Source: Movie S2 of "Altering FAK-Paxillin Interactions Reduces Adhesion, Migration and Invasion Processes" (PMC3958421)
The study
The authors put wild-type FAK, or a FAK with two point mutations in its focal adhesion targeting domain (I936E/I998E), into mouse embryonic fibroblasts lacking FAK. They compare these cells with FAK-/- cells to test what FAK-paxillin binding does in focal adhesions and cell behaviour.

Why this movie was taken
It is the wild-type FAK condition in a set of three; the other movies show a FAK-/- cell and a mutant-FAK cell. The fibroblast is FAK-/- re-expressing GFP-tagged wild-type FAK, plus CFP-paxillin, which marks focal adhesions. Cells were grown on fibronectin to confluence and the layer scratched with a pipette tip before imaging. Single panel, live TIRF (442 nm laser, 60x), which lights only the cell base near the coverslip. Contrast appears inverted, so darker means more CFP-paxillin. One frame per minute for 1 h, 60 frames; no clock or scale bar in the frames.

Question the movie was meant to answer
How stable are paxillin-marked adhesions over an hour in a fibroblast with wild-type FAK, and does this differ between parts of the cell?

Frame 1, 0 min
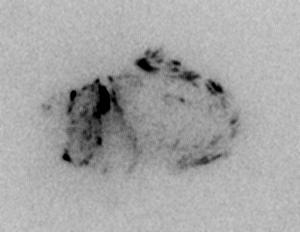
The fibroblast grips fibronectin through integrin clusters, and paxillin is one of the scaffold proteins that gather on their cytoplasmic side, where talin and vinculin couple them to actin. FAK's targeting domain binds paxillin's LD motifs. From other work, FAK-Src signalling at these sites promotes turnover: new adhesions form behind an advancing edge, then either disassemble or mature under myosin tension, while old ones must release for the cell to move. With wild-type FAK restored, this cell gives the baseline for asking how long adhesions last, and where, when FAK can bind paxillin.

At the start the cell is already spread and anchored mainly around its margin. CFP-paxillin is concentrated in separate clusters along the broad, curved edge and in an elongated adhesion on one flank, while the base between them holds little, so traction is probably borne at the periphery. The narrower end has a different organisation: a very large paxillin plaque, compact adhesions at its corners, and diffuse or punctate paxillin between them. This could be a retracting rear, or a neighbouring or overlapping cell. The broad edge is a candidate front, but one frame shows neither direction nor stability, and the densest plaques look saturated, which could hide changes in paxillin content.

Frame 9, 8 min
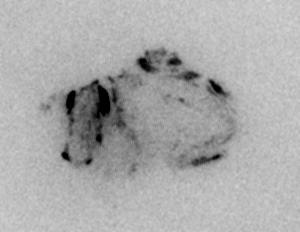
The cell is sorting its adhesions rather than moving: some strengthen while small ones nearby dissolve, and the outline barely shifts. At the narrow end, the adhesion facing the large plaque lengthens and gains paxillin steadily from the first minute, roughly doubling its dense area by 4 min, and one basal corner condenses into a compact spot. Paxillin puncta between them thin out. Growth along the cell margin fits maturation under actomyosin tension, with integrins and scaffold recruited where pull is sustained, though actin and force are not visible here.

The broad edge behaves unevenly. Small adhesions at its far tip fade gradually over these 8 min, losing about half their signal by 5 min and leaving a faint band slightly further in, whereas neighbouring paired clusters consolidate into single plaques and the flank adhesion concentrates toward its outer end. The tip loss could reflect FAK-promoted disassembly or the membrane lifting out of the TIRF field. The biggest plaque holds its place but already loses roughly a sixth of its densest area; saturation hides any exchange of paxillin within it. The narrow end is not yet retracting, so the rear assignment remains unsupported.

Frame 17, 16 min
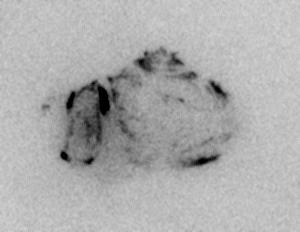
The cell now turns adhesions over at different rates in different regions, while its outline stays nearly fixed. Much of the broad edge loses paxillin: the compact plaque on the projecting part, dense from the start, loosens, and its newly consolidated neighbours thin into streaks with small pointed extensions at the rim, so consolidation beside the projection was transient. The adhesion near the rounded end slims but stays dense. Over the same minutes the flank adhesion gains paxillin and becomes one dense, tapered plaque, and the summed signal of the whole cell base does not fall, so bleaching cannot explain the losses. The flank plaque's shape suggests sustained pull along its axis, probably from attached stress fibres.

At the narrow end, the largest plaque persists but sheds its margins, its densest area now about 70% of the starting value. The outer basal corner persists and the other corner broadens, but the adhesion facing the large plaque slims after a peak near 8-10 min, ending its earlier growth. The smaller adhesion below the large plaque stretches, then largely disperses after 13 min. Local disassembly beside lasting plaques fits FAK-regulated turnover, although loss of tension could do the same. The narrow end still does not retract.

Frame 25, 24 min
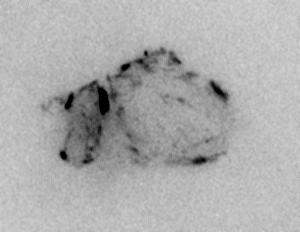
The cell builds a new adhesion while dismantling others, so turnover on the broad edge now includes assembly as well as loss. Paxillin begins gathering at about 19 min on the margin between the largest plaque and the projecting part, and condenses into a dense plaque by 23 min. The neighbouring plaque on the projection shrinks to small remnants meanwhile. The margin beside the new plaque creeps outward by about 3% of the cell's length, so grip is being renewed on a slowly advancing stretch of edge, probably with integrins and scaffold proteins recruited under a small protrusion or where tension has shifted.

The tapered flank plaque opposite the projection stays dense to about 20 min, then loses paxillin and contracts to a small core with thin tails, so its earlier strengthening did not last. The adhesion between the projection and the rounded end becomes somewhat longer and denser over the same period, so the flank loss is not simply bleaching.

At the narrow end, the inner basal corner weakens and breaks into puncta, while the largest plaque and outer corner persist. This end mixes lasting and short-lived adhesions, and still does not retract.

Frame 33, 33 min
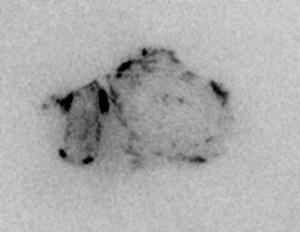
The cell now assembles adhesions most actively at its narrow end, which weakens the idea that this is a retracting rear. The adhesion facing the largest plaque stays slim until about 28 min. Paxillin then gathers on its outward side, beside faint extensions beyond the margin, and by 33 min the two have merged into a broad, wedge-shaped plaque. New outer adhesions probably formed under a small protrusion and joined the old one. The inner basal corner also recovers, its puncta replaced by a compact plaque, so its earlier breakup was temporary remodelling.

The broad edge becomes lopsided. Beside the projection, the plaque born at about 19 min lengthens along the margin and gains a small satellite from about 28 min, consistent with maturation under tension, and this shoulder keeps edging outward. On the other side, the two adhesions between the projection and the rounded end dissolve almost completely by about 30 min, and the rounded end draws in slightly. Grip is therefore moving along the edge toward the narrow end. The flank core keeps thinning, and the adhesion near the rounded end frays but holds. The largest plaque stays anchored while its densest area falls to a little over half the starting value, and the outer basal corner persists: long-lived sites remain while neighbours turn over within minutes.

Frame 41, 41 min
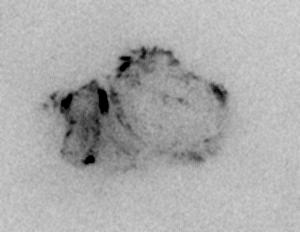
The cell now dismantles one of its most durable adhesions, showing that long life does not make a site permanent. The outer basal corner of the narrow end, anchored since the start, shrinks from about 33 min, has lost roughly half its dense area by 35-36 min and is almost gone by 40 min. Faint paxillin still marks that corner, so the membrane has not fully left the TIRF field and the plaque probably disassembled before any large retraction. The adjoining side margin then bows slightly inward and gathers small new clusters by 41 min, while the inner corner thickens and the largest plaque holds. Load has perhaps shifted to these sites. The wedge-shaped plaque reaches its greatest extent near 38 min.

On the broad edge, a second plaque appears outside the one born at about 19 min, from about 36 min, and becomes dense beside it. Short paxillin streaks multiply along the projection's rim, consistent with new adhesions under small protrusions, and this shoulder of the cell continues to advance. Meanwhile the flank remnant spreads into a weak, diffuse patch, so assembly and loss remain locally controlled.

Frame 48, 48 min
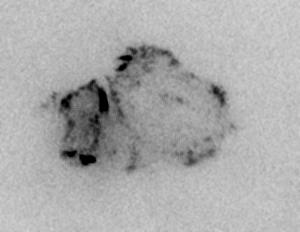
The cell rebuilds grip where it had just let go: the outer basal corner of the narrow end stays nearly bare until 43 min, paxillin condenses just inward of the lost plaque at 43-45 min, then spreads back to the original corner, giving a dense plaque by 48 min. The inner corner's plaque broadens toward it. The earlier loss was therefore local disassembly before renewal, not the start of retraction. The small clusters on the adjoining side margin merge along a line and stay strong until about 46 min, so they span the gap between loss and rebuilding and could have carried load meanwhile; they are only starting to weaken.

The wedge-shaped plaque loses paxillin and fragments from about 45 min as spots line the rim toward the apex; puncta also gather below the largest plaque, which holds. Paxillin now outlines much of this narrow region, keeping a separate or overlapping cell possible.

Elsewhere, a short streak forms on the basal margin between the narrow end and the flank at about 42-45 min and weakens again by 48 min, a brief adhesion. The inner of the paired plaques shrinks and the projection's streaks blur, while the flank patch regains paxillin as small clusters along its margin. This simultaneous gain and loss suggests local control, probably through FAK-Src signalling and tension, neither of which is visible here.

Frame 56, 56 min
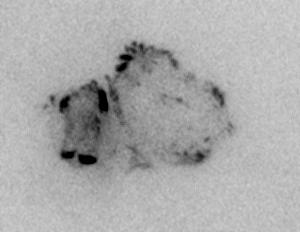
The cell concentrates its grip into fewer, denser adhesions at the narrow end while seeding small ones at the projection. Both basal corner plaques become compact and smooth-edged, so the outer one, rebuilt since 43 min, has held. The wedge-shaped plaque regathers into a smaller compact body, densest near 54-55 min but reaching only about two-thirds of its earlier extent, so its fragmentation was followed by partial recovery. Meanwhile puncta along the side margins and below the largest plaque fade into diffuse signal, and the rim line toward the apex weakens. Scaffold is probably retained where tension is sustained and released elsewhere. Spots beyond the wedge sharpen by 55 min, perhaps new adhesions under a small protrusion.

On the projection, blurred paxillin resolves from about 51 min into short, outward-pointing adhesions, and the inner paired plaque thickens again. The rounded end, which had been drawing in, extends again from about 48 min by about 5% of the cell's length, with a small new paxillin spot at its tip; nascent adhesions probably form under this protrusion. The flank patch gathers into one denser spot, while the adhesion near the rounded end slims. The largest plaque still holds at about half its starting dense area, although saturation conceals any exchange within it.

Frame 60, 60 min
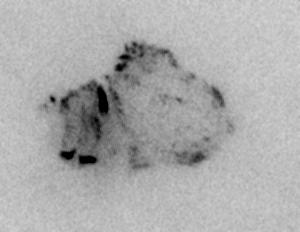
The cell ends the hour still redistributing grip, with little change of outline in these last minutes. The wedge-shaped plaque loses paxillin steadily from about 56 min and is a loose remnant by 60 min, so its partial recovery was brief. A spot just beyond it condenses by the last frame, perhaps a nascent adhesion taking over outside the old one. Below the largest plaque, the paxillin that had dispersed gathers from about 58 min into an elongated streak, possibly aligned by stress fibres. The largest plaque and both basal corners hold.

On the projection, the paired plaques slim slightly, while the flank spot loosens again.

With wild-type FAK, then, lifetimes in this one cell span a wide range. Small marginal adhesions come and go within about 5-20 min; the plaque born at about 19 min lasts to the end; the inner basal corner and the adhesion near the rounded end stay occupied all hour while remodelling or fading; and the largest plaque never moves, yet ends with only about 60% of its starting dense area. The cell does not translocate, but the shoulder of the projection has advanced by roughly an eighth of the cell's length since about 16 min, while the edge beside the rounded end has drawn in, so slow reshaping accompanies the turnover. FAK-Src signalling and tension could both contribute; assigning the turnover to FAK-paxillin binding needs the FAK-/- and mutant cells.

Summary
The fibroblast holds fibronectin through integrin clusters whose paxillin-containing scaffolds link to actin, and it remodels them continuously while staying in place. At 0 min, grip lies mainly around the margin. By 16 min the projection's plaque has loosened while the flank adhesion has become dense; that flank plaque then shrinks to a remnant by 33 min. A new plaque starts near the projection at about 19 min and is joined by a second from about 36 min, as this shoulder of the cell advances by roughly an eighth of the cell's length. Meanwhile the adhesions between the projection and the rounded end dissolve by about 30 min, and that edge draws in. At the narrow end, the wedge-shaped plaque assembles by 33 min, fragments from about 45 min, partly regathers by 55 min and disperses by 60 min. The outer basal corner lasts about 35 min, is nearly bare by 40 min and is rebuilt by 48 min. The largest plaque stays throughout, but its densest area falls to about half by 48-56 min. The summed signal of the cell base changes by only a few per cent, so bleaching explains little of this. Opposite changes at the same time argue for local control, plausibly through FAK-Src signalling and actomyosin tension, neither of which is visible. The cell slowly reshapes but does not translocate.

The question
Answered partly. Stability differs by region and by site. Small marginal adhesions assemble, dissolve or rebuild within about 5-20 min; in other fibroblasts too, most paxillin adhesions last under 10 min while many live longer (PMC3136503). The narrow end keeps the most lasting grip: its largest plaque shrinks but never moves, and its inner basal corner stays occupied and grows, though the outer corner and wedge are unstable. The projection and flank change most, as the 0, 16, 33 and 48 min frames show. The adhesion near the rounded end stays occupied throughout but frays and fades, and the plaque born at 19 min lasts to the end, so the broad edge is not uniformly unstable. The advancing shoulder is the best candidate front, but no clear rear retracts, and saturation hides exchange within dense plaques. This is one cell. In the companion movies, the FAK-/- cell also gains and loses marginal plaques within minutes while changing shape more, so turnover as such does not require FAK; the mutant cell's signal fades heavily, which prevents a direct comparison of lifetimes. Linking the rates to FAK-paxillin binding needs many cells per condition.

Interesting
1. The outer basal corner loses its plaque and regains one nearby, slightly inward and stretched along the basal margin (33, 48, 60 min). The site may keep integrins or matrix that favour reassembly, with altered stress direction. The event is clear; the cause is a guess. Test: image integrin, actin and fibronectin together, with traction force microscopy.

2. A small paxillin spot beneath the cell's centre appears in nearly the same place at 0, 16, 33, 48 and 60 min. It could be a fibrillar-like adhesion under low tension; an immobile non-adhesive structure is possible. Persistence is fairly sure, identity is not. Test: label tensin and α5 integrin, and photobleach it.

3. A faint paxillin line runs beside the largest plaque, bordering the narrow region (0, 33, 60 min). That region may be a second, abutting cell, making its stability unrelated to front-rear polarity. Confidence is low to moderate. Test: membrane and nuclear markers, with N-cadherin staining.

